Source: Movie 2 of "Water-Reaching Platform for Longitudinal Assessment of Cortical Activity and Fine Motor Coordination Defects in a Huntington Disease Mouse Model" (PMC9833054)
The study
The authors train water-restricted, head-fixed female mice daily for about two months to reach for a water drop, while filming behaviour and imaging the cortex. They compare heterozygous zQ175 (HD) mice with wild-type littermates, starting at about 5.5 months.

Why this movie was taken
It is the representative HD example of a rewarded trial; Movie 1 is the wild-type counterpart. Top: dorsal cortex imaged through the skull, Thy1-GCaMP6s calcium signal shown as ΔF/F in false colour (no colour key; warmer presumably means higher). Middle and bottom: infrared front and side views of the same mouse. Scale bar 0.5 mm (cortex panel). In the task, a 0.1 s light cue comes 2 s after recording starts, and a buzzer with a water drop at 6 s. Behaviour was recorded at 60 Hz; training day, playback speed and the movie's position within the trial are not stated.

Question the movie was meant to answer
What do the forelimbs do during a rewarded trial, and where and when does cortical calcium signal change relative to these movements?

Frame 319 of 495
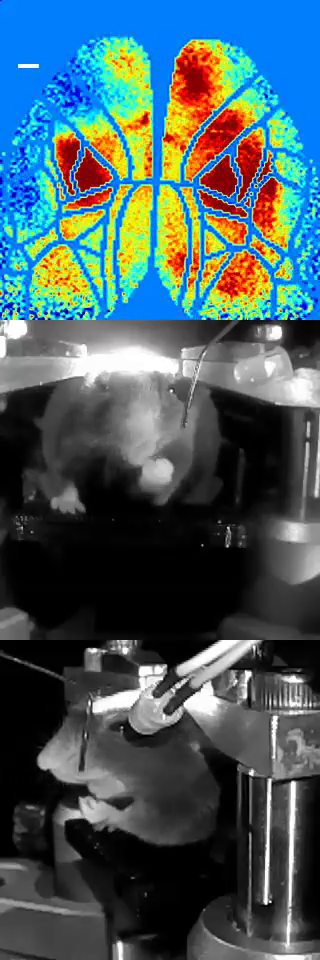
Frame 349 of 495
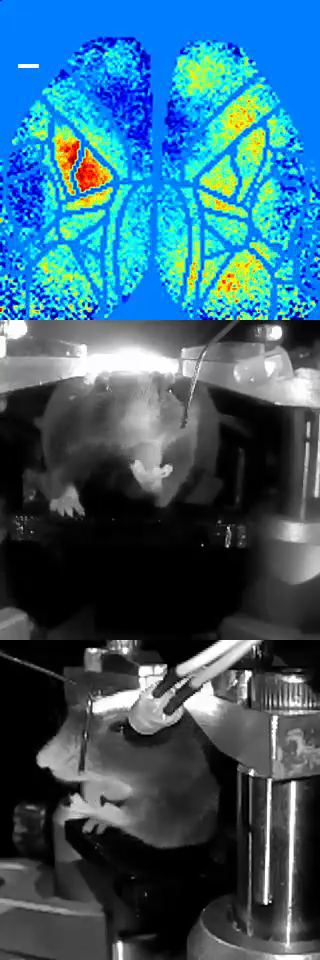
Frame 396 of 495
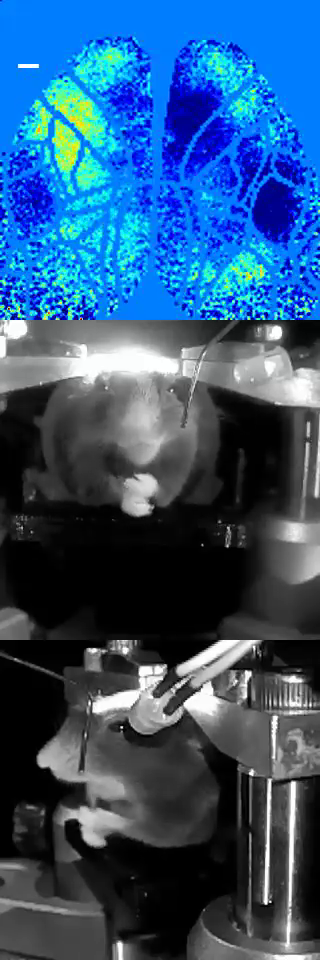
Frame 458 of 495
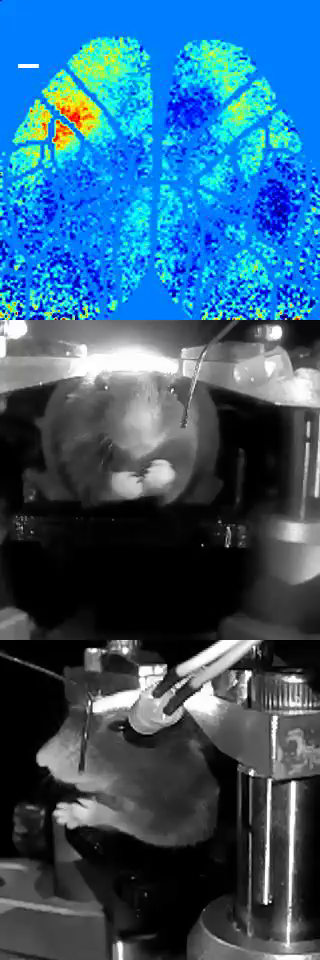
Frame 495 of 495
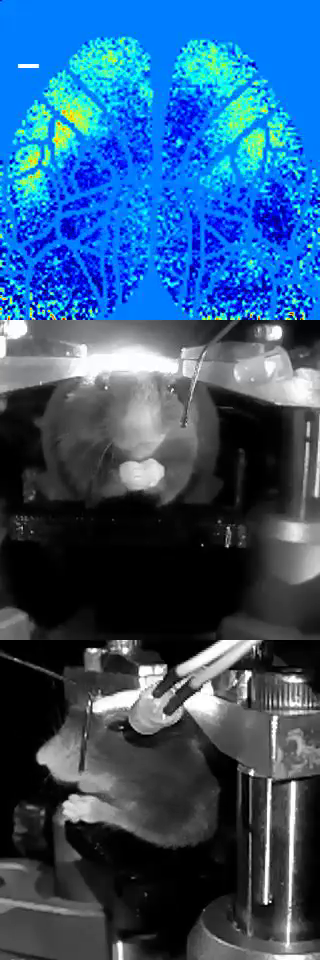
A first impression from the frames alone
A compact anterolateral focus dominates cortex during two-handed drinking while midline cortex is quiet. Seen: as both paws come to the mouth, most of cortex falls. One anterolateral patch survives the broad low near frame 438, peaks around 452–458, then shares activity with its counterpart during the symmetric clasp. It differs in place and time from the midline and limb pattern of reaching. Known: an anterolateral forelimb-orofacial zone is linked to hand-mouth food handling in mice. Inference: this patch could be that zone working in water consumption, with its laterality following which paw is being adjusted.

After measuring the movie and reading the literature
Hand-and-mouth cortex patch during drinking
In one trial of one mouse drinking a water drop from its paws, activity shrinks to a small patch at the front outer edge of cortex, and in one trial of a second mouse the matching region falls silent when the paw goes down although rhythmic jaw movement continues.

When a head-fixed mouse has seized a water drop, it brings its paw to its mouth and drinks. Does a small anterolateral patch of cortex belong to this stage, and to two-handed drinking in particular? The evidence is one HD trial and one WT trial, so nothing here speaks for a genotype or a population.

What cannot be tested comes first. There are no repeats, no stimulation or inhibition, no view of the tongue, and no paw held up away from the mouth. Frame-by-frame correlations of the patch with jaw or paw motion are no better than many shifted copies.

The patch itself is real. In 7 of 7 windows after frame 403 the strongest point of cortex is the same spot on the image left. It covers 3-4% of cortex at half height, peaks near 4.2% dF/F at frame 457, and is later joined by a weaker right partner. Relative to rest it is higher than during the reach, while other cortex is much lower. 'Quiet' midline cortex is nevertheless mostly slightly above rest, since the clip appears centred on its own mean. The final rise starts at 421, before the paws part at 449.

The WT trial narrows the interpretation. That mouse drinks with its left paw only, and the right lateral motor and upper-limb region stays active, a broader mirror of the HD patch (r=0.53 mirrored, -0.09 unmirrored). After the paw goes down the jaw still moves rhythmically but the right site returns to rest (1 of 1 epoch). So two hands are not needed, and jaw rhythm is not enough.

Which side dominates agrees with the engaged paw in 2 of 2 left-paw epochs, and changes at frame 376 after the right paw lifts. Three results count against a simple opposite-paw rule specific to this zone: the left site begins rising before the right paw lifts, the right site fades while the left paw stays at the mouth, and medial M1 and barrel cortex change side too. Hand-mouth motor cortex fits best (inference, about 55%); plain forelimb posture remains open.

The source text passages I read and its region plots do not describe the patch, but Fig. 5A shows faint late anterolateral spots in both genotypes. The nearest paper, PMC13104950, already reports late, sustained activity in a lateral hand-mouth area during food handling. What is new is the setting: water drinking, seen across dorsal cortex.

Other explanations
1. Contralateral forelimb posture, load or touch, no mouth component, ~20%. For: WT activity spreads over M1 and upper-limb cortex, and those areas share the side pattern. Against: during the HD reach the left site stays below the cortical median. Not separable with these two movies.
2. Licking/jaw or mouth cortex alone, ~12%. For: jaw moves throughout 315-495 in HD; site borders mouth cortex. Against: the WT paws-down epoch, 1 of 1; HD jaw rms is 5.98, 6.63, 5.62 while the left patch goes 0.24, 0.33, 0.50. The jaw correlation test excludes nothing, and lick versus chew cannot be told apart.
3. Blood-volume or movement artefact, ~8%. For: right medial M1 and barrel are low after strong activation, a few pixels below rest; the side shift shared by several areas could partly be slow undershoot on the right; midline spots near 367, 382, 424 look vascular. Against: green-reflectance subtraction; a stable, compact focus rising above its own reach level.
4. Display centring/clipping as full cause, ~3%: the focus survives rest-referencing.
5. HD-specific phenomenon, ~2%: late lateral activity also appears in the WT movie and in WT panels of Fig. 5A.

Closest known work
Nearest: PMC13104950 (2026 preprint; opened, passages). Head-fixed mice handle food with either or both hands; spikes in fl-M1, fl-M2 and a lateral oral and manual area (LOM; 1.8 AP, 2.3-2.5 mm ML). LOM has delayed, sustained activity in oromanual epochs and is relatively quiet in holding/chewing, when the jaw is most rhythmic. SAME: lateral anterior site, late and sustained, hand-mouth, not jaw rhythm. DIFFERS: solid food, spikes; LOM is largely hand-independent, fl-M1/M2 partly hand-dependent, so the one-sided signal here may contain forelimb M1. LEFT AS NEW: only the setting (water drinking, whole dorsal cortex) and a single-trial side change.
PMC12136752 (2025 preprint; opened, only abstract available): rostral forelimb-orofacial area (RFO) evokes eating-like hand-mouth movement and follows pasta handling. Same proposed function; different behaviour and method.
PMC9833054 (source; opened): Fig. 5A.
PMC6859494 and PMC10073205 (search openings only; not opened): tongue-jaw M1 encoding lick direction; segregated forelimb representations.

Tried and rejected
Rejected: repeated/spliced frames as cause; two-handedness as a requirement; jaw rhythm as sufficient. Came out against or empty: jaw and paw-motion correlations; site-specificity of the side change. Dropped: late blue areas as general blood-flow undershoot, since most are at or above rest. Discarded: mirror-correlation lines of a check, which compared WT with itself through a coding error; a check replaces them. Not settled: movie rate (40 or 60 Hz; jaw rhythm 4.9 or 7.3 Hz), so times are in frames.

